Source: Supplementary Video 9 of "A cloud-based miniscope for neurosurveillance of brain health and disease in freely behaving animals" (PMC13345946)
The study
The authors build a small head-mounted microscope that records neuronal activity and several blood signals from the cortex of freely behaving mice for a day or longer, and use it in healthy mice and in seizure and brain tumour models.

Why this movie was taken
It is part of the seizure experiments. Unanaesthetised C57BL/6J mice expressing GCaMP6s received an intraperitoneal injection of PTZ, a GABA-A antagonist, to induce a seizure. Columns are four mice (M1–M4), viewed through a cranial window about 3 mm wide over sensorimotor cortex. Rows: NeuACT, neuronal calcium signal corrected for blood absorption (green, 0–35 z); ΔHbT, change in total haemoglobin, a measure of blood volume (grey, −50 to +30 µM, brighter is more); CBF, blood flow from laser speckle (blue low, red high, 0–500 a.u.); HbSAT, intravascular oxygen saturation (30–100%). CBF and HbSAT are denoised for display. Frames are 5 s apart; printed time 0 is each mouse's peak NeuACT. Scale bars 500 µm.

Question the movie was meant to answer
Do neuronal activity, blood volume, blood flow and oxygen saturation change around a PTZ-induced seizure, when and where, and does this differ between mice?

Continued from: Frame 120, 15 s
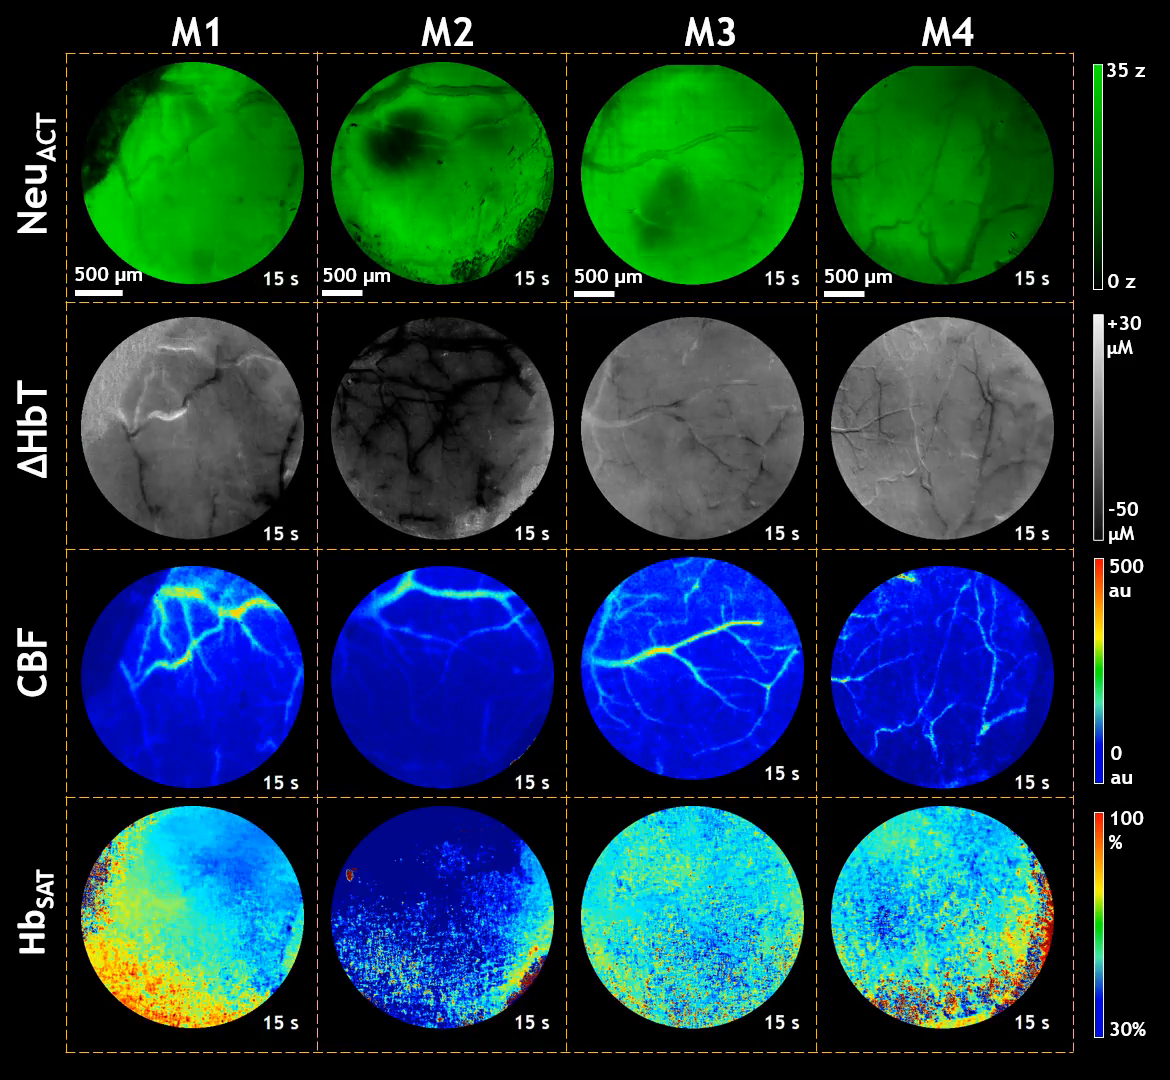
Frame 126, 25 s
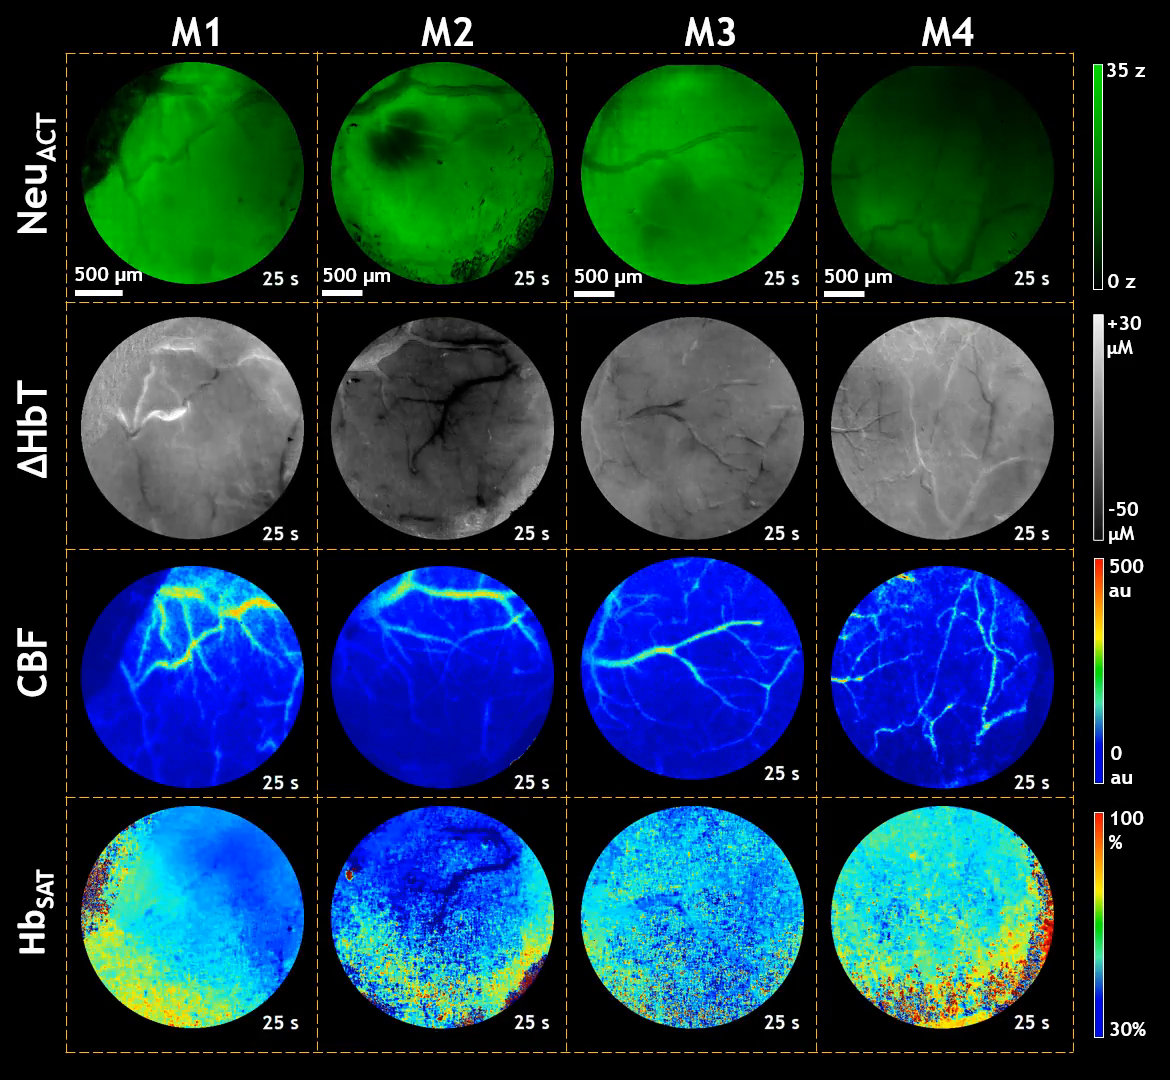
Activity keeps subsiding in all four cortices, but only M4 shows a clean recovery: its neurons fall to about 10 z, well under half their peak, as its vessels refill, flow rises and HbSAT climbs to about 58%. Firing fades first on the side that lost blood first, in M4 and also in M1 and M2. Lower demand and better delivery probably both contribute to M4's recovery.

M2's neurons ease only modestly, so returning supply better explains its reoxygenation. Its tissue regains haemoglobin, flow returns to pial branches, and HbSAT rises broadly, to about 47%, by 25 s. One pial tree stays depleted and reads lowest. It is the tree that filled with well-oxygenated blood at ignition, so it is probably an artery still constricted, and low haemoglobin makes its saturation doubtful.

I called M3 the first to recover, but that was transient: its main vein's trunk loses blood, flow slows in the vein and in the feeding artery, and HbSAT slips despite weaker firing, suggesting renewed constriction or lower perfusion pressure.

M1 gains flow and volume yet HbSAT falls. Persistent consumption, venous pooling or impaired breathing could explain this, as could the earlier high values having been overestimates.

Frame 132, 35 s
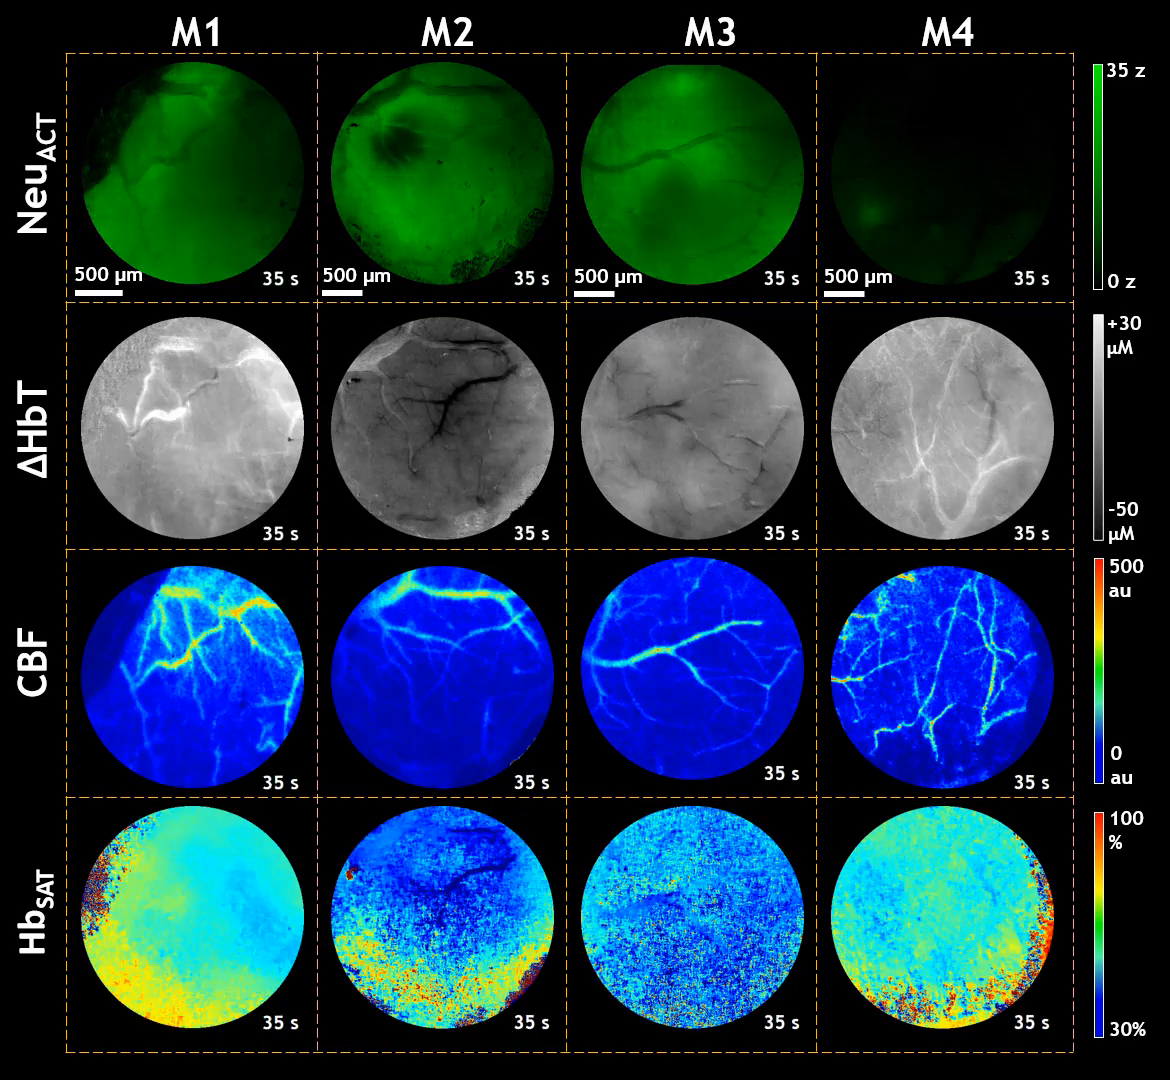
M1's cortex reoxygenates as firing subsides, M4's and M2's hold steady, and M3's slips deeper into hypoxia. In M4, NeuACT is nearly gone except for one small patch of neurons, on the side whose supply failed last. This could be residual discharge where excitability stays high, or locally slow calcium clearance. Its larger pial vessels keep filling and CBF edges up although demand has collapsed, a postictal surplus that suggests slowly reversing dilation or venous filling; HbSAT stays near 58%.

M1's neurons quieten mostly on the side starved first, and HbSAT climbs from about 46% to 54% there as tissue volume rises and CBF changes little. Its 25 s desaturation was therefore transient, and falling consumption probably helps reverse it.

M2's depleted tree begins to refill and neighbouring branches gain blood, but the window stays near 48% and the tree itself lower, while its neurons fall quiet first on the side that emptied first.

M3's HbSAT falls to just under 50% despite weaker NeuACT. Flow in its artery stays well below the preictal level, its main vein's trunk stays depleted, and parts of the tissue gain haemoglobin, fitting sluggish delivery with pooling of deoxygenated blood; impaired breathing could add to it.

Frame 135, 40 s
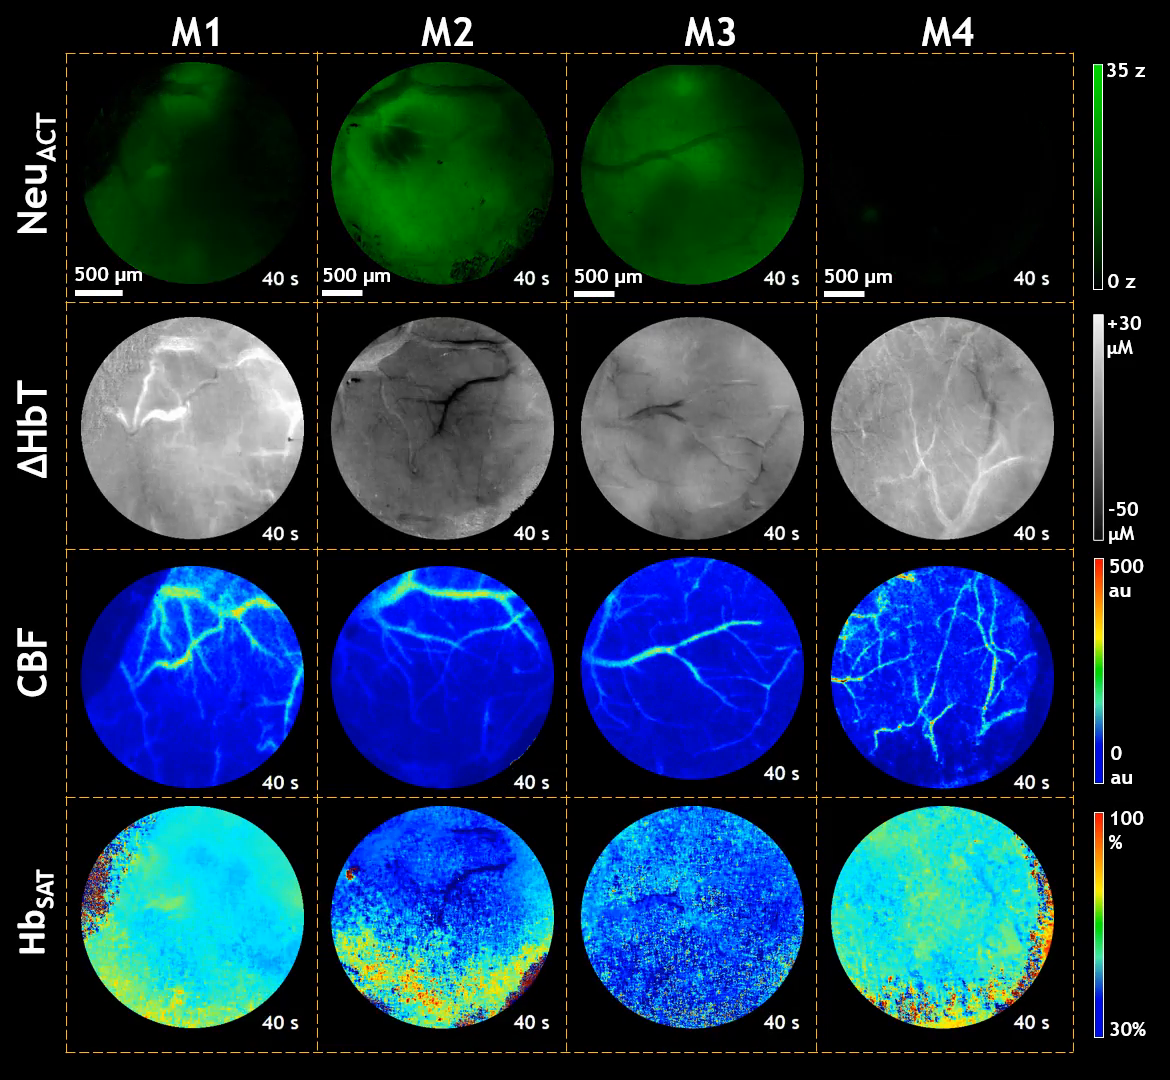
M1's cortex leaves its seizure abruptly: within one 5 s step its neurons fall nearly silent on the side that was already quieter and dim sharply elsewhere, leaving residual activity near one margin and in a small central patch. This looks like loss of network synchrony with a few excitable sites outlasting it, though GCaMP6s decay blurs the exact end. Its pial vessels stay engorged, but tissue flow eases and the best-oxygenated side slips toward 60%, so falling demand does not bring a simple oxygen rebound; delivery is probably subsiding too.

M3's hypoxia deepens to about 46% while its neurons weaken. Flow in its artery has not slowed further but remains at roughly two-thirds of its quiet preictal level, so reduced delivery still suffices as an explanation; poorly oxygenated arterial blood, perhaps from impaired breathing, could add to it, although breathing was not shown.

M2 still fires broadly, least on the side that lost blood first; its tissue regains slightly more blood, but its tree stays depleted and poorly oxygenated. M4's last active patch almost disappears while its vessels remain full and oxygen holds near 57%, prolonging the postictal surplus.

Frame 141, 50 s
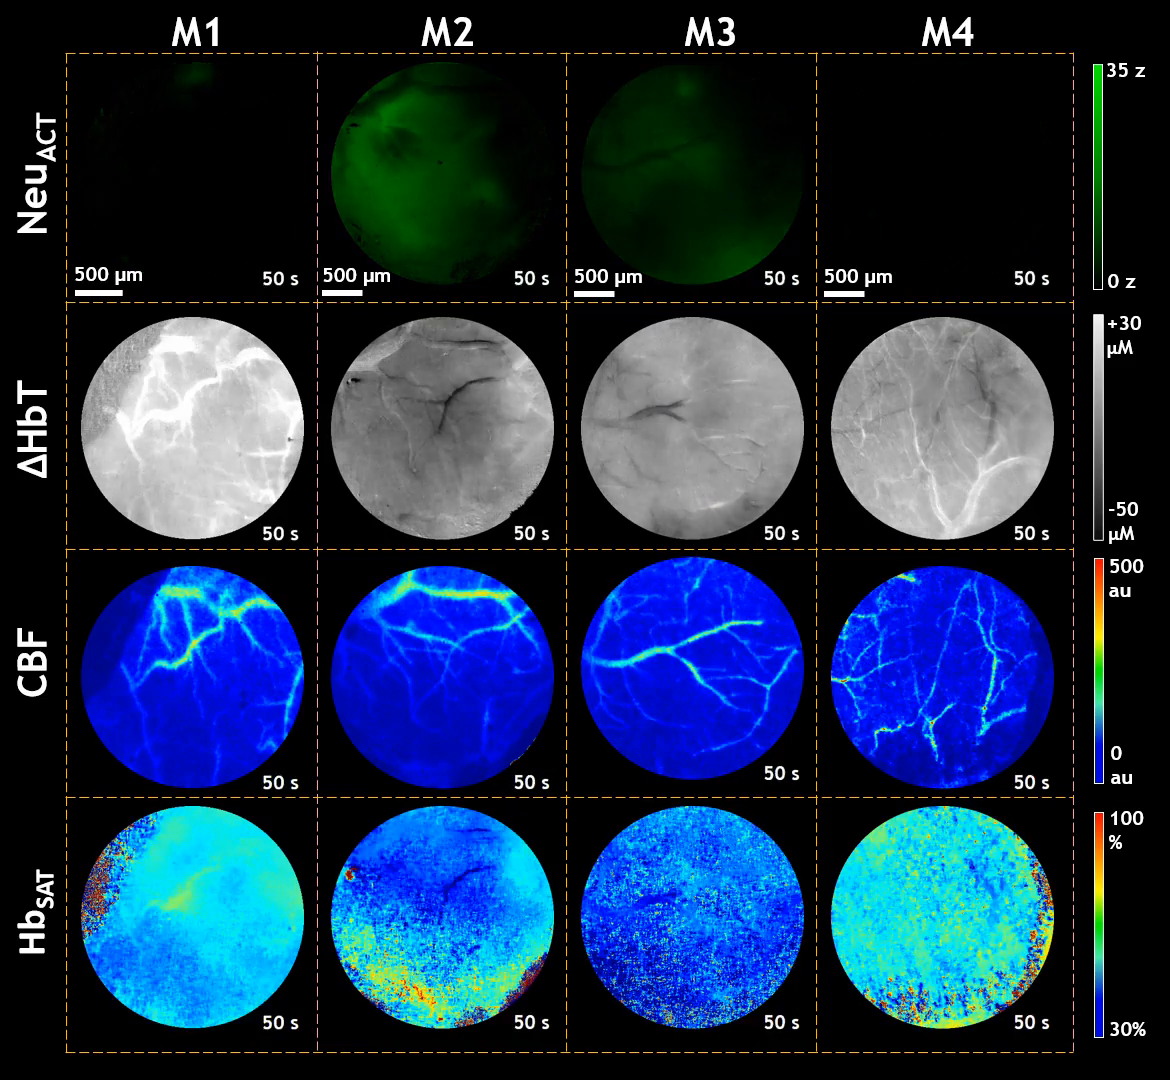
M1's and M4's cortices are now essentially silent, yet their vessels behave oppositely. M1's pial tree swells further by 50 s and stands out at just under 60%, above the surrounding cortex. It therefore probably carries arterial blood, which fits persistent dilation better than the venous pooling I suggested earlier. Even so, the side previously best oxygenated drops to about 50%. Firing has ended there, so uneven delivery or lingering metabolic recovery, such as ion pumping, is likelier than ongoing discharge.

M4's postictal surplus fades: tissue and finer branches lose haemoglobin and HbSAT slips slightly, while its largest vessels stay full. Arterioles are probably regaining tone as the larger vessels, perhaps veins, drain more slowly.

M2's neurons are silent on the side that lost blood first and still active opposite, so firing retreats in the same direction the depletion travelled. Its depleted tree gains blood and branch flow edges up, but much of the cortex remains in the mid-to-upper 40s.

M3's firing fades and its artery speeds up, yet HbSAT stays near 45%. A refilling but still slow supply could do this, as could poorly oxygenated inflow or repayment of an oxygen debt.

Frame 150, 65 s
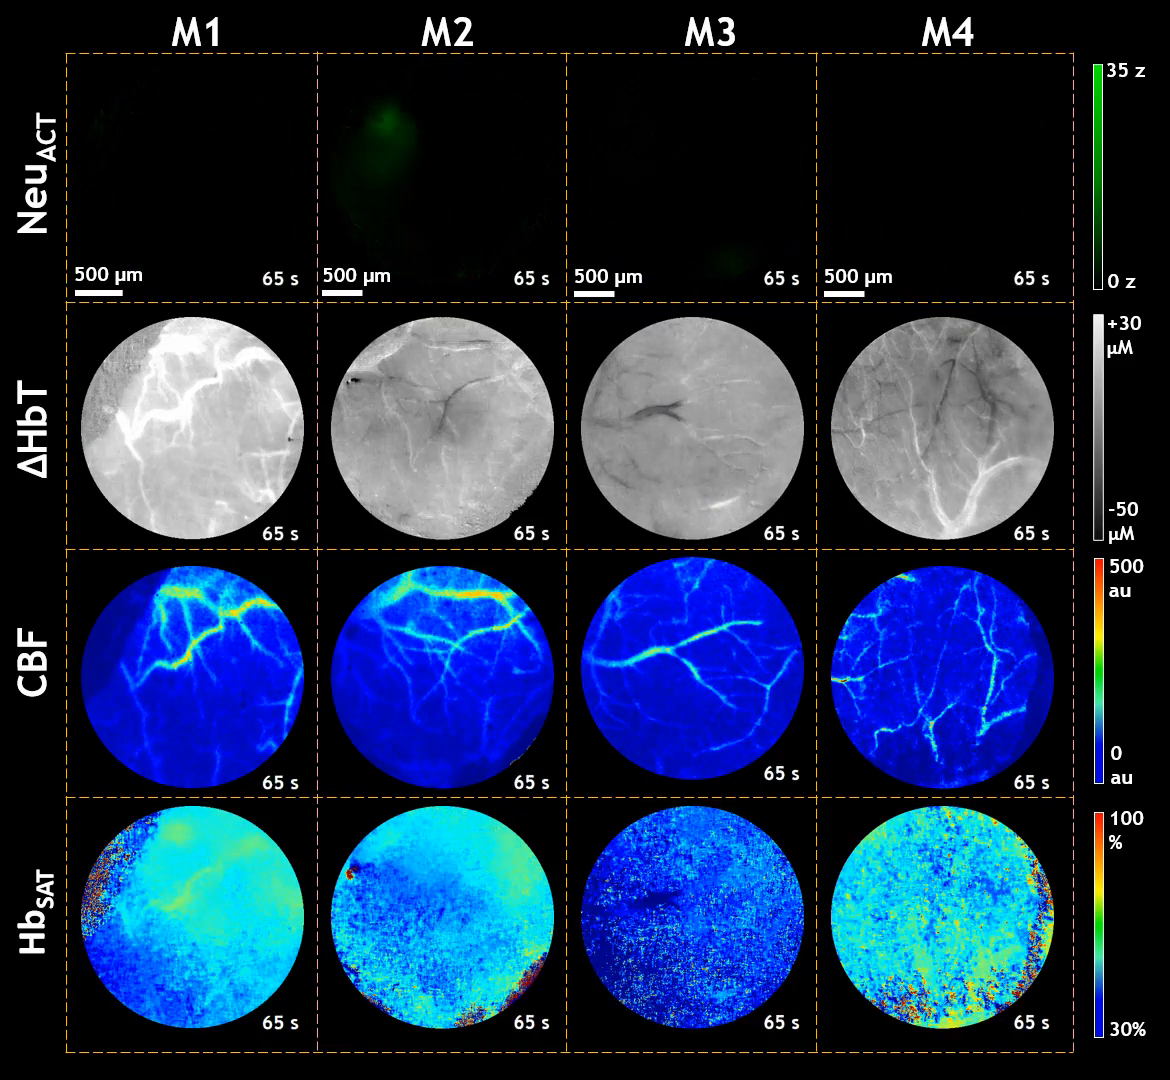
M2's seizure ends as a retreat: its neurons fall silent progressively from the side that lost blood first, leaving a single active patch near the opposite margin by 65 s. Probably synchrony collapses across the network while one site, where supply failed last, stays excitable. Its tissue and pial branches refill and speed up, and HbSAT evens out in the low 50s. The depleted tree regains haemoglobin, flow and oxygen together, favouring a relaxing artery over a vein. The opposite margin's earlier high oxygen reading falls as blood returns, so it was probably overestimated.

M3's neurons are nearly silent, yet HbSAT sinks to about 43%, and to the mid-30s toward one side, so ongoing discharge cannot explain its hypoxia. Flow in its artery slips again and its main vein's trunk reads depleted although the branches feeding it have refilled, so reduced delivery and poorly oxygenated inflow both remain candidates.

M1 also desaturates without firing: its affected side drops to about 45% while the pial tree flows slightly faster, implying poor distribution downstream. M4 loses more blood from tissue and some branches, but HbSAT holds near 54%. Sustained postictal arteriolar constriction is known in awake mice [PMC7566700] and could contribute.

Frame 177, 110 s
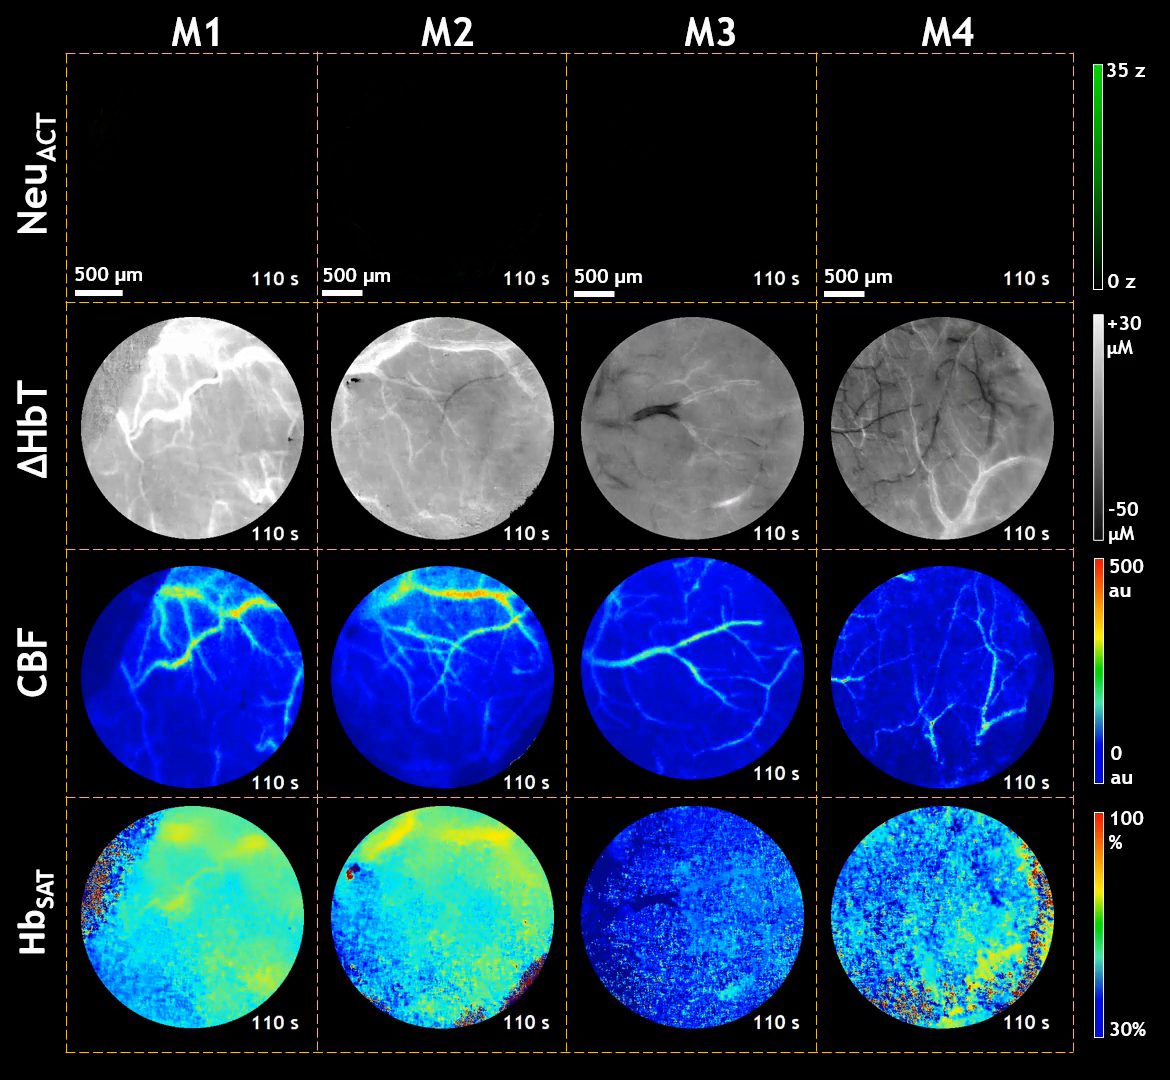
With firing over, the four cortices enter a postictal phase in which blood supply no longer tracks neuronal activity. M2's last patch shrinks by 70 s and is gone by 75 s. NeuACT then stays dark in all four, so continued discharge cannot explain the differences, though a scale starting at 0 z would hide suppression below baseline.

M2 recovers best: its formerly depleted tree nearly evens out, its large marginal vessels fill, and HbSAT climbs to roughly 52-62%, fitting relaxing arterioles and low demand. M1's affected side regains oxygen to just over 50% as tissue blood volume falls a little and pial vessels stay full, so its maldistribution eases slowly.

M4, first to recover, now declines: tissue and fine branches steadily lose haemoglobin, flow weakens and HbSAT becomes patchy around 50%, strengthening the case for delayed postictal constriction. M3 stays near 42-43%. Its tissue loses blood and its main vein's trunk remains depleted, and flow in its artery slips further before recovering to about nine-tenths of its quiet preictal level. Delivery is therefore returning without a matching gain in oxygen, which makes slow flow a weaker explanation than it was at 40 s.

